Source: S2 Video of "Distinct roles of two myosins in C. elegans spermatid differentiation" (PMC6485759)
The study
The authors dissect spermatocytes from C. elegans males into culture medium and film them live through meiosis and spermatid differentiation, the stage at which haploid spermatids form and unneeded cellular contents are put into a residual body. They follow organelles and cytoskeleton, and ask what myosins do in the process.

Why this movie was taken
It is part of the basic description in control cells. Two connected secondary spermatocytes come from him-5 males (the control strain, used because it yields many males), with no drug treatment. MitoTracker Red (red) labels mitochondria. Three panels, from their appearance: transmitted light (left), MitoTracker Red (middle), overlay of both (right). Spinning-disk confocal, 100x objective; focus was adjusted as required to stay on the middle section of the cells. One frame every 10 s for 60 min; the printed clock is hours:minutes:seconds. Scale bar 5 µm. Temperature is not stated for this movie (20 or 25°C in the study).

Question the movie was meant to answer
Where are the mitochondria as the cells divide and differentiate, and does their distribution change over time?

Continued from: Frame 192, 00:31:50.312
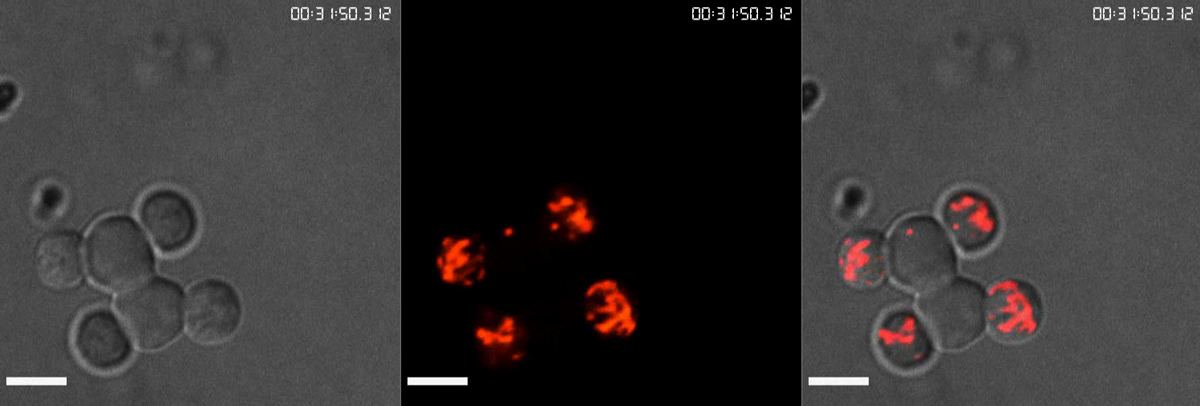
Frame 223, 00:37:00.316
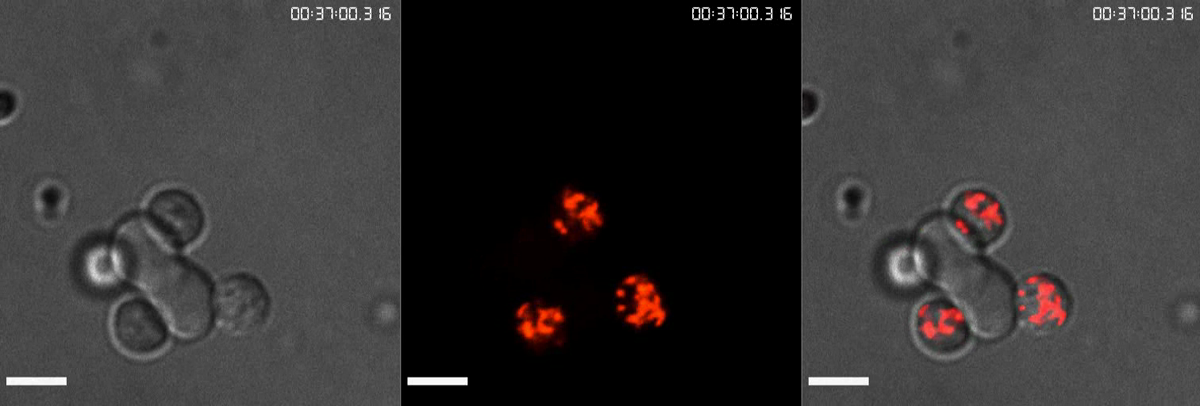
The two residual bodies press together into one elongated, waisted mass, with three spermatids clearly attached around it, and may be starting to merge. A boundary between them stays traceable across the waist, broad at about 33:20–34:50 and a sharp line again at 35:10–36:10. It then fades, and by 37:00 the outlines run smoothly across a shallow waist. Merging, perhaps by widening of a bridge left from meiosis I, would do this, but the view tilts and refocuses in the same minute, which could hide a membrane. No membrane marker is present to decide.

The mitochondrial partition holds. One spermatid of the original upper cell, at the far end, shows fewer mitochondria from 32:40 to 36:10 and then a full cluster again, so its mitochondria had left the plane. One spermatid of the original lower cell fades gradually, then disappears from the fluorescence at 37:00 as its outline becomes a bright out-of-focus disc, so loss of membrane potential need not be invoked. The stray mitochondrion stays in the upper residual body, visible through most of 33:10 to 36:40 but not at 37:00, when refocusing may hide it. No spermatid has visibly detached.

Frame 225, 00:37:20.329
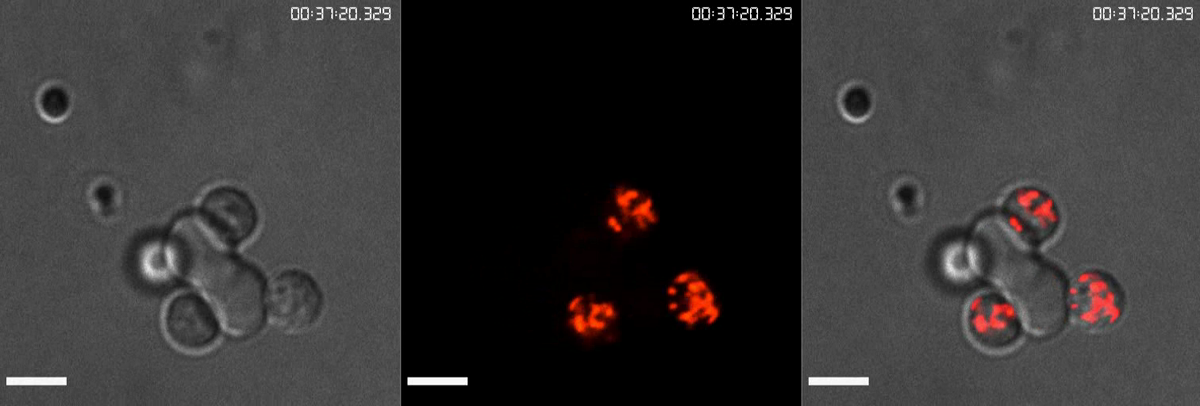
The spermatids and residual mass are holding their arrangement. All three in-focus spermatids stay attached, and the residual mass keeps its smooth outline and shallow waist. The group shifts with the debris in the medium, so this is movement of the field rather than cell motility, which spermatids would not be expected to show before activation.

Individual mitochondria can be matched across the 20 s, including a pair of rods near the residual-body side of one spermatid and two separate dots facing it in another. Even these, the mitochondria closest to the residual mass, do not move toward it, so retention seems to involve more than distance from the neck. They are probably held by attachment or crowding around the chromatin, or a closed or narrow neck blocks passage; neither structure is labelled.

The fourth spermatid is still out of focus and the stray mitochondrion is still not seen, so neither its fate nor fusion of the residual bodies is resolved.

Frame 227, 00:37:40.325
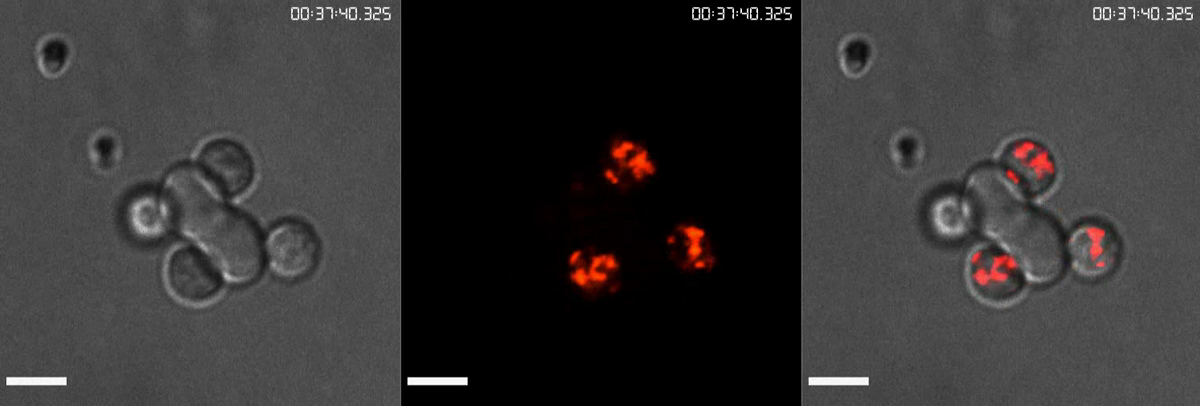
The spermatids and residual mass hold their arrangement, and the mitochondrial partition still stands. The one clear change is in the spermatid beyond the far end of the residual mass: its mitochondria thin within 20 s from a full cluster to a central bar with a few dim dots, while its outline brightens and looks slightly smaller. That is best explained by the spermatid pivoting on its neck, so that the section crosses a different level. The two dots nearest the residual mass fade in place rather than passing into it, and the other two in-focus spermatids keep their mitochondrial patterns, which argues against a general loss of membrane potential.

The fourth spermatid looks slightly less defocused, perhaps tilting back toward the plane. A very faint signal also appears near the upper end of the residual mass; it could be the stray mitochondrion, or haze from that spermatid. The mass stays smooth and waisted, leaving fusion unresolved.

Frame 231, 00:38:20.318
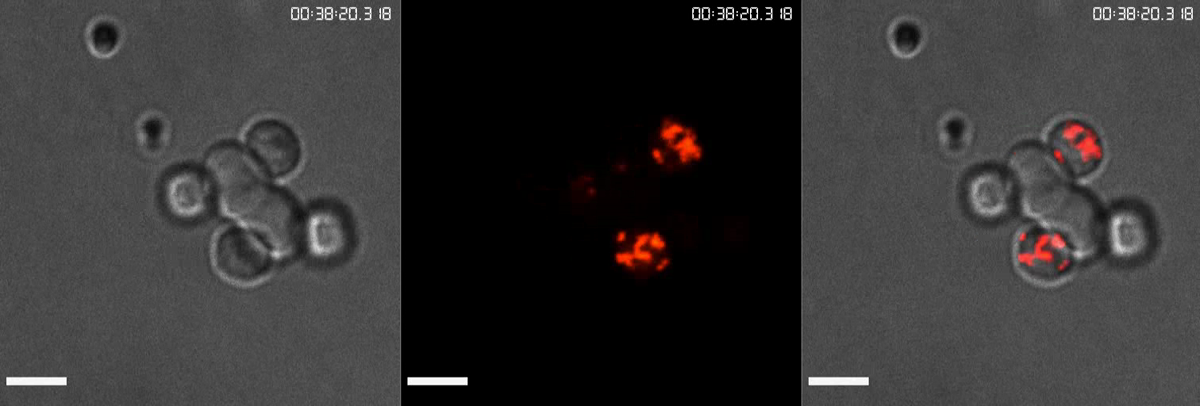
The spermatids remain attached to the residual mass, and the whole group is probably tilting. The spermatid at the far end loses its remaining bar of mitochondria from view by 38:10 as its outline becomes a bright, defocused disc, while the fourth spermatid, on the opposite side, regains a faint arc and dot. The two spermatids between them keep nearly the same mitochondrial patterns, so neither refocusing nor a general loss of membrane potential explains the change well. A see-saw of the joined cells now seems at least as likely as my earlier idea that one spermatid pivots on its neck.

The fourth spermatid's weak signal shows that it still holds some labelled mitochondria. A separate dot also reappears within the upper end of the residual mass from 37:50, flickering in brightness. It is probably the stray mitochondrion, still labelled and left behind rather than newly leaked, since no mitochondrion is seen crossing a neck. The waist of the mass looks slightly sharper, but tilt could cause that, so fusion stays unresolved.

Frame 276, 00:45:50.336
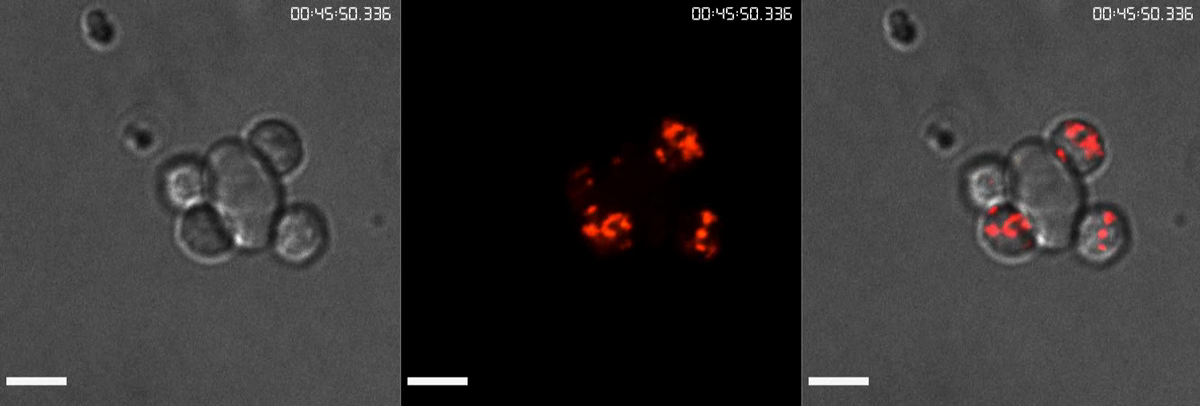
The two residual bodies have most likely fused into one. Their shared mass loses its waist gradually, is nearly smooth by 42:00, and shortens from roughly 11 to 9.5 µm into a single oval by 45:50. Surface or cortical tension rounding up continuous cytoplasm would do this, and tilt alone explains such a lasting change less well. Another control pair of this study, in transmitted light, also turns two abutting residual bodies into one smooth mass. Without a membrane marker, an internal partition cannot be excluded.

As the mass rounds, one spermatid slides along it until it touches its neighbour, carrying its mitochondrial pattern almost unchanged. None has clearly separated from the mass.

The far-end spermatid's mitochondria return at 42:00 and are bright by 45:50, confirming that they had left the plane. The fourth spermatid's arc also comes and goes, so all four still hold labelled mitochondria. The stray dot stays near the upper margin of the residual mass, brightening and dimming along with that arc, as focus would produce. The mitochondrial partition therefore survives the probable merger, with no visible backflow.

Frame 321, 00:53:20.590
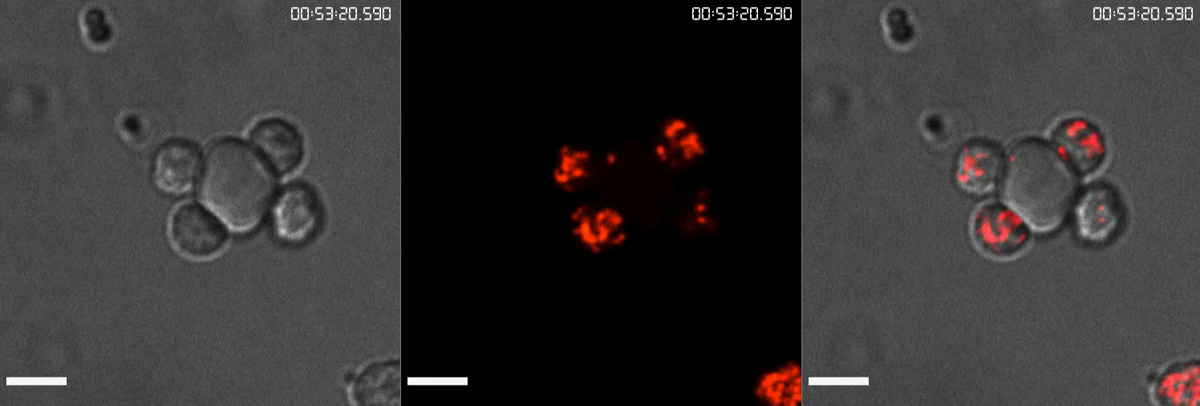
The fused residual body is still rounding up. It shortens gradually from about 9.5 to 8 µm and becomes slightly wider, with no waist or visible internal boundary. This strengthens the case for merger: cortical tension acting on one continuous cytoplasm would round it without requiring loss of volume, though a hidden partition remains possible.

As the mass changes shape, the two neighbouring spermatids move apart along its surface, so their earlier contact was not lasting adhesion. All four still abut the residual body, but whether bridges persist cannot be seen.

The fourth spermatid tilts back into focus and shows a full mitochondrial cluster by 49:40, confirming that it kept its share, while the far-end spermatid dims as its outline defocuses. The stray mitochondrion brightens and fades with the fourth spermatid but stays at the residual body's margin, still labelled. The best-focused spermatid keeps nearly the same mitochondrial pattern for over seven minutes, including a dot facing the residual body, so retention remains stable.

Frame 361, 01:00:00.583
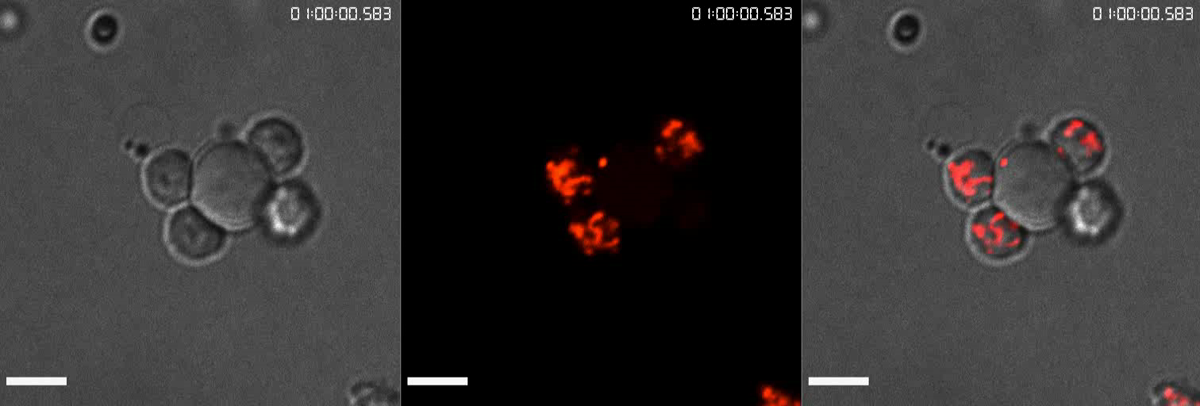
The residual body continues to round up, shortening from about 8 to 7.5 µm while widening slightly, so it ends nearly circular with no visible partition. The gradual relaxation still fits cortical tension acting on one fused cytoplasm. All four spermatids still abut it an hour in; whether bridges persist cannot be seen, and no release is shown.

In the last minute or so, the fourth spermatid shifts along the residual body toward its lower neighbour, and its mitochondria go from a compact ring to a branched bar. Rotation of the spermatid is likelier than sudden remodelling. Earlier, a short tubule on its residual-body side appears without crossing over. The far-end spermatid's signal is almost gone by 55:30 as its outline defocuses, so this is not evidence of depolarization.

The stray mitochondrion stays at the residual body's margin, still labelled; whether it is still energized is not shown. Mitochondrial sorting, largely complete before the buds formed, has thus held throughout, with this one lasting visible exception.

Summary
Two connected secondary spermatocytes divide and sort their mitochondria into four spermatids, leaving a common residual mass nearly free of them. Mitochondria spread through each cell at 0:00 form collars around an unlabelled centre, probably chromosomes and spindle, in both cells by about 4:50. The collars open into two groups between about 10:50 and 14:20, before any furrow is visible. The groups stay about 4 µm apart until about 16:00, then separate as the furrow deepens, probably with anaphase II spindle elongation, reaching 9 µm by 21:20 and 11 µm by 24:20. The lower cell clearly furrows by 17:40, and four lobes are present by 21:20.

The furrows then apparently relax, and a broad, mitochondria-poor middle forms in both cells by 26:20. New constrictions where it meets each end mark off the spermatids. The two residual bodies round up by 31:50, keep a visible boundary until about 36:10, probably merge by 45:50, and become one nearly circular body by 60:00. The spermatids still abut it, keeping labelled mitochondria that may support them after unneeded contents are discarded.

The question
Mitochondrial distribution changes strongly. Mitochondria encircle the cell centre before division (7:20), split into two groups (14:20), and lie toward the outer ends of most lobes by 21:20. After the residual bodies form, they remain in the spermatids; by 37:20 they occupy much of the in-focus spermatids rather than only their outer sides. One small mitochondrion is left at the margin of the residual body formed by the original lower cell, still visible at 60:00. A second, in the middle of the original upper cell until about 23:50, is lost from view. Sorting therefore largely precedes budding and then holds.

The movie answers the distribution question clearly in the imaged section, but only partly for whole cells, because spermatids tilt out of focus. It does not show the mechanism.

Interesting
1. The residual bodies probably fuse: their boundary fades after about 36:10 and the waist disappears by 45:50. A bridge left from meiosis I may widen. Confidence is fairly good, since another control pair of this study also ends with one smooth body. A membrane marker in z-stacks, or photoactivating a cytoplasmic protein in one body, would test continuity.

2. One mitochondrion stays in the residual body with its label, from about 27:30 to 60:00. It may simply have missed capture. I am fairly sure it is left behind, but its potential is unknown, since the common MitoTracker Red can stay bound after potential is lost (PMC11083894). TMRM with an uncoupler control, plus a genetically encoded mitochondrial marker, would show whether potential matters.

3. Mitochondria take up two poles before furrowing, probably before chromosomes separate: in nmy-2 mutant cells of this study they already flank a single chromatin mass. They do not visibly return when the furrow relaxes (21:50–26:20), suggesting active retention. Astral microtubules may set up the separation, but tubulin complexes later move to the spermatid–residual body junctions (PMC9713428). In the nmy-2 mutant many mitochondria stay in the residual body, so myosin II matters. The timing is well supported, the mechanism a guess. Imaging tubulin and chromatin in control cells, then depolymerizing microtubules before or after separation, would tell setting up from retention.

